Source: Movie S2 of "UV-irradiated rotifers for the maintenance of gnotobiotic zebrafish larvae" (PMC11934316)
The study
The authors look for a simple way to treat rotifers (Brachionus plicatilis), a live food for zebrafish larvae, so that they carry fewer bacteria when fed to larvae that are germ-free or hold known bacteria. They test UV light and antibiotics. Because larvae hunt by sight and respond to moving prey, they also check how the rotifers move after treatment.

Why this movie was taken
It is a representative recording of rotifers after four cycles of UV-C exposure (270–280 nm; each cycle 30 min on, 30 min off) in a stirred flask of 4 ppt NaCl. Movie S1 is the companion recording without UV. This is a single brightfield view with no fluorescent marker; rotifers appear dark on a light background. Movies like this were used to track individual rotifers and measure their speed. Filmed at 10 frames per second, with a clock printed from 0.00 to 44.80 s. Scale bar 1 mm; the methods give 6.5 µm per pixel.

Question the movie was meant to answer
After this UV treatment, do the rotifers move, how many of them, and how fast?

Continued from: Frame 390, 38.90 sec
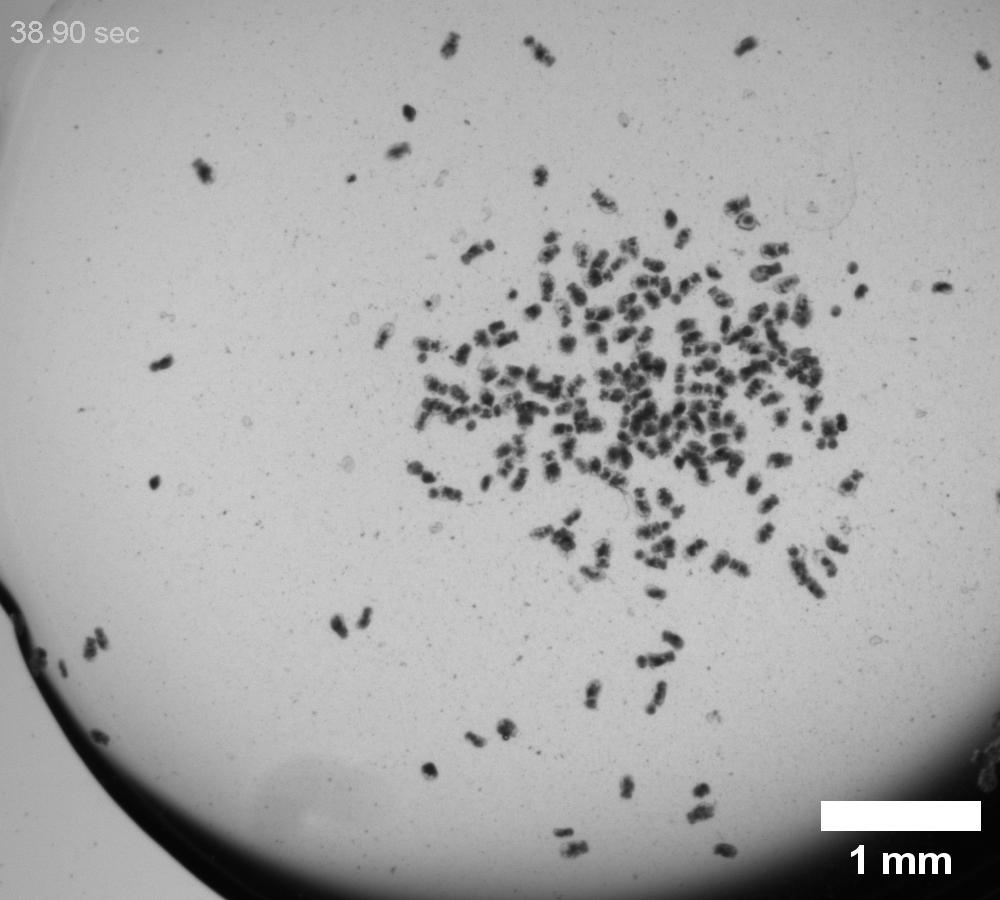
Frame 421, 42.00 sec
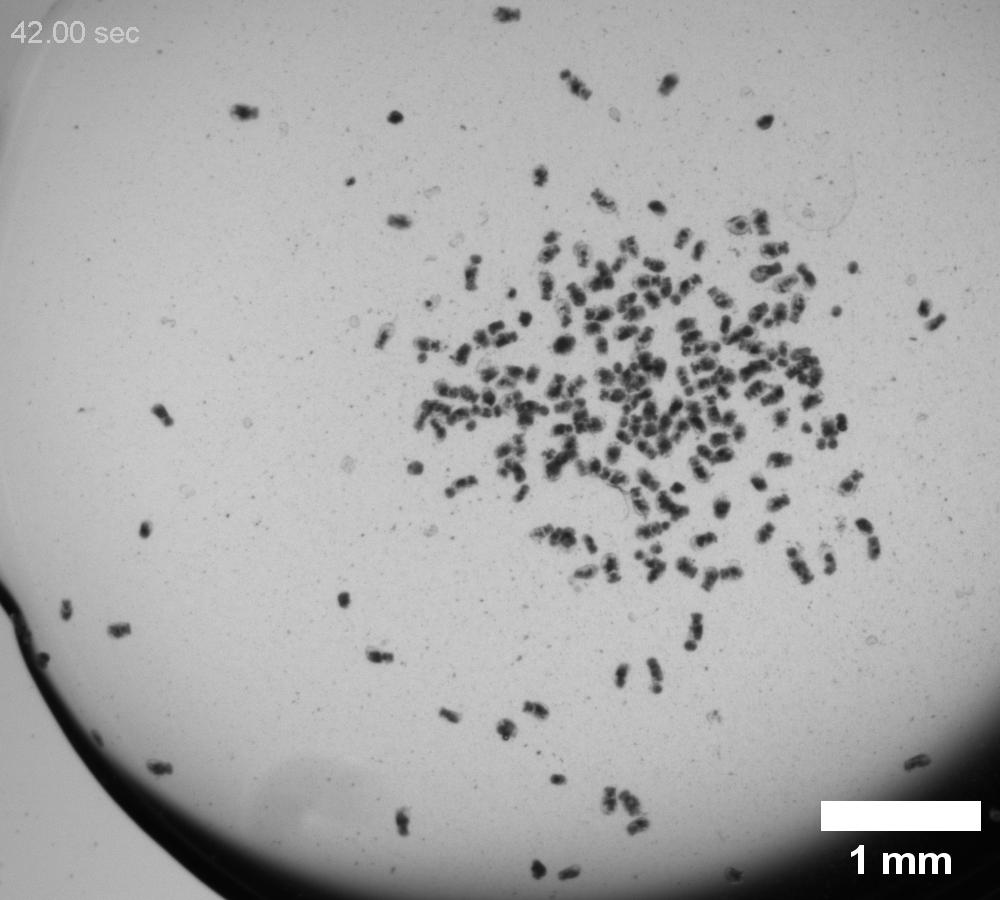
Swimming rotifers keep cycling between fast and slow phases, as their helical paths would predict. The newcomer that accelerated at upper right now makes a U-turn, shortens and slows from about 0.3 to 0.12 mm/s, while a compact body at lower left lengthens and speeds up from roughly 0.07 to 0.19 mm/s. Rhythmic tilting probably explains this better than failing cilia, though brief corona retraction remains possible.

The looping animal passes the slow compact body and sweeps another half-circle, about 0.45 mm across, at a steady 0.3 mm/s. The upper-left swimmer turns in the same sense, and the far-left one completes a U-turn in the other.

Egg carriers can steer too: the one I called straight-swimming probably now curves through nearly a right angle at 0.11 mm/s, egg trailing, while its neighbour mostly pivots. A pair below the crowd travels in contact for over 2 s, then begins to part. The pale individual and two small round bodies remain fixed.

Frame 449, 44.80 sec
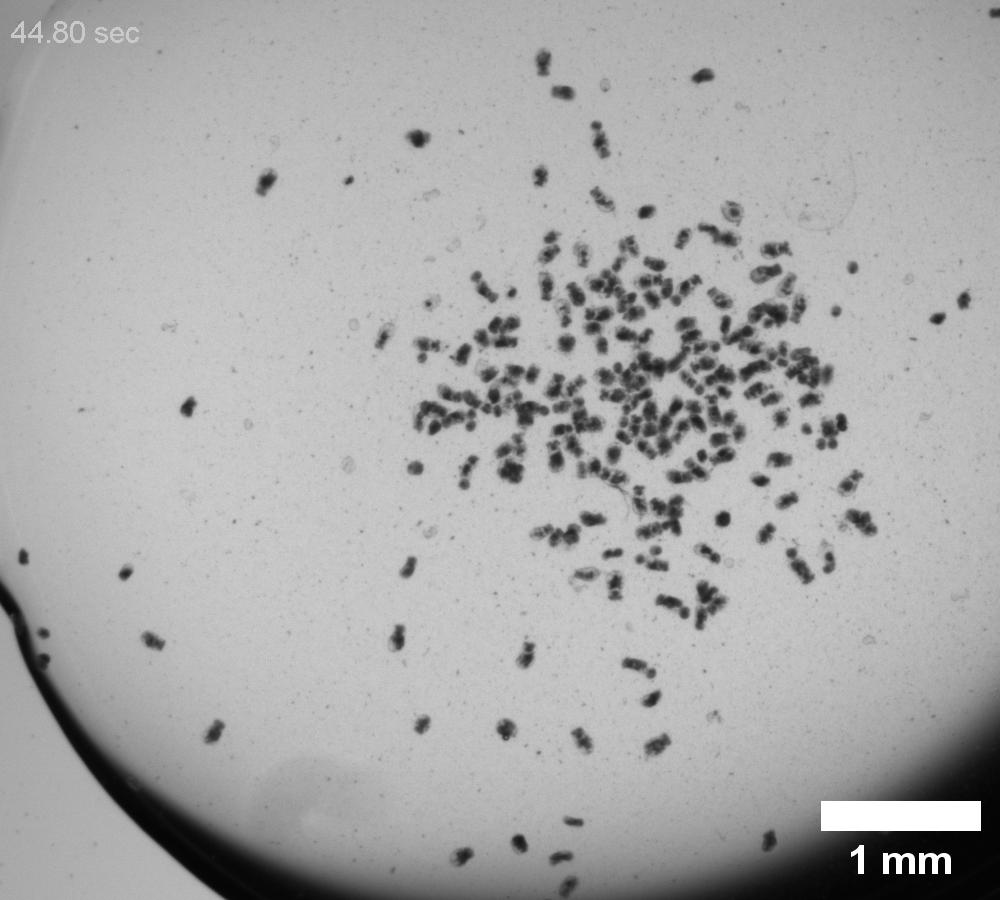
Coronal cilia are still driving the rotifers at the end of the recording, with at most a slight slowing over 45 s. The looping animal completes another half-circle at about 0.3 mm/s and overlaps the slow compact body, which drifts on at about 0.06 mm/s.

Contacts remain mostly temporary. The pair below the crowd has fully parted, ending about 1 mm apart; one of them swims beside a third rotifer for a moment before the two bend away from each other. A swimmer crosses an egg carrier above the crowd at about 0.23 mm/s. That carrier curves on at 0.13 mm/s with its egg trailing, while one below pivots around its egg end. At the lower edge, several animals have just converged into a knot. Compact bodies at lower left and upper right lengthen again, while the far-left one shortens and slows, probably by tilting.

Four UV cycles thus left many adults with working cilia, but weaker swimming: free swimmers average about 0.13 mm/s, against about 0.34 mm/s in the untreated recording. Fixed animals remain unresolved, and the surviving fraction and later survival need longer observation.

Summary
*Brachionus* swims by beating the cilia of its corona, which pull the body forward and steer it, while muscles can withdraw corona and foot. Four UV cycles left this system working in many adults, but at reduced speed. By 2.2 s, rotifers around a dense crowd were following separate curved paths, and they did so until 44.8 s. A small drifting particle upper left of the crowd moved only about 0.025 mm/s early on and had almost stopped by the end, so a current did not carry these swimmers.

Individuals alternated between fast, elongated phases and slow, compact ones. Some compact bodies resumed swimming (6.2, 15.9 and 38.9 s), so stillness was not proof of death. Apparent egg carriers often pivoted, though some advanced at about 0.1–0.13 mm/s. Most contacts broke within seconds. The crowd stayed in place but was slowly reworked: of 90 crowd bodies followed throughout, 24 ended within 0.025 mm of their start, while 21 had shifted more than a body length. In the untreated crowd, 66 of 67 stayed within half a body length.

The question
The rotifers move after UV: animals reposition, diverge and turn independently (2.2, 4.1 and 8.8 s), and do so to the end. Free swimmers average 0.13 mm/s (median 0.12; most 0.06–0.25, with brief peaks near 0.4). In Movie S1, the untreated recording, the same tracking gives 0.34 mm/s (most 0.15–0.52), so treated swimmers run at about 40% of that speed. These are track fragments from one field each, seen in projection, so batch differences cannot be excluded. Over 45 s the pooled speed falls slightly, but individual tracks show no consistent decline.

About 30 free swimmers could be tracked at any moment, mostly outside the crowd; the untreated field gave about 19. The living fraction is not resolved: overlap, animals crossing the view's edge and temporary stillness prevent a reliable count, and swimmers may nudge inert neighbours.

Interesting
1. The crowd persists although its members shift and are exchanged, whereas the untreated crowd is almost motionless. The treated crowd may therefore hold many weak or anchored living animals rather than only dead ones; passive nudging is the alternative. Confidence is low. Vital staining, gentle flow and changed lighting would separate these.

2. Swimmers trace repeated arcs or loops (30.4–44.8 s). Turns favour one sense about two to one in both recordings, at similar turning rates, so looping is probably normal, perhaps helical swimming near a surface. Slower thrust with unchanged turning would make tighter loops after UV. Side-view, high-speed imaging of the corona in deep and shallow chambers would test it.

3. Apparent egg carriers often swing the front around a slowly shifting egg end (18.3, 27.9 s), yet others swim straight or curve at near the average free speed. Foot anchoring may matter more than egg drag; confidence is low. Higher magnification should show the foot, and speeds could be compared before and after egg removal. Egg hatching would show whether UV harmed dividing embryos.

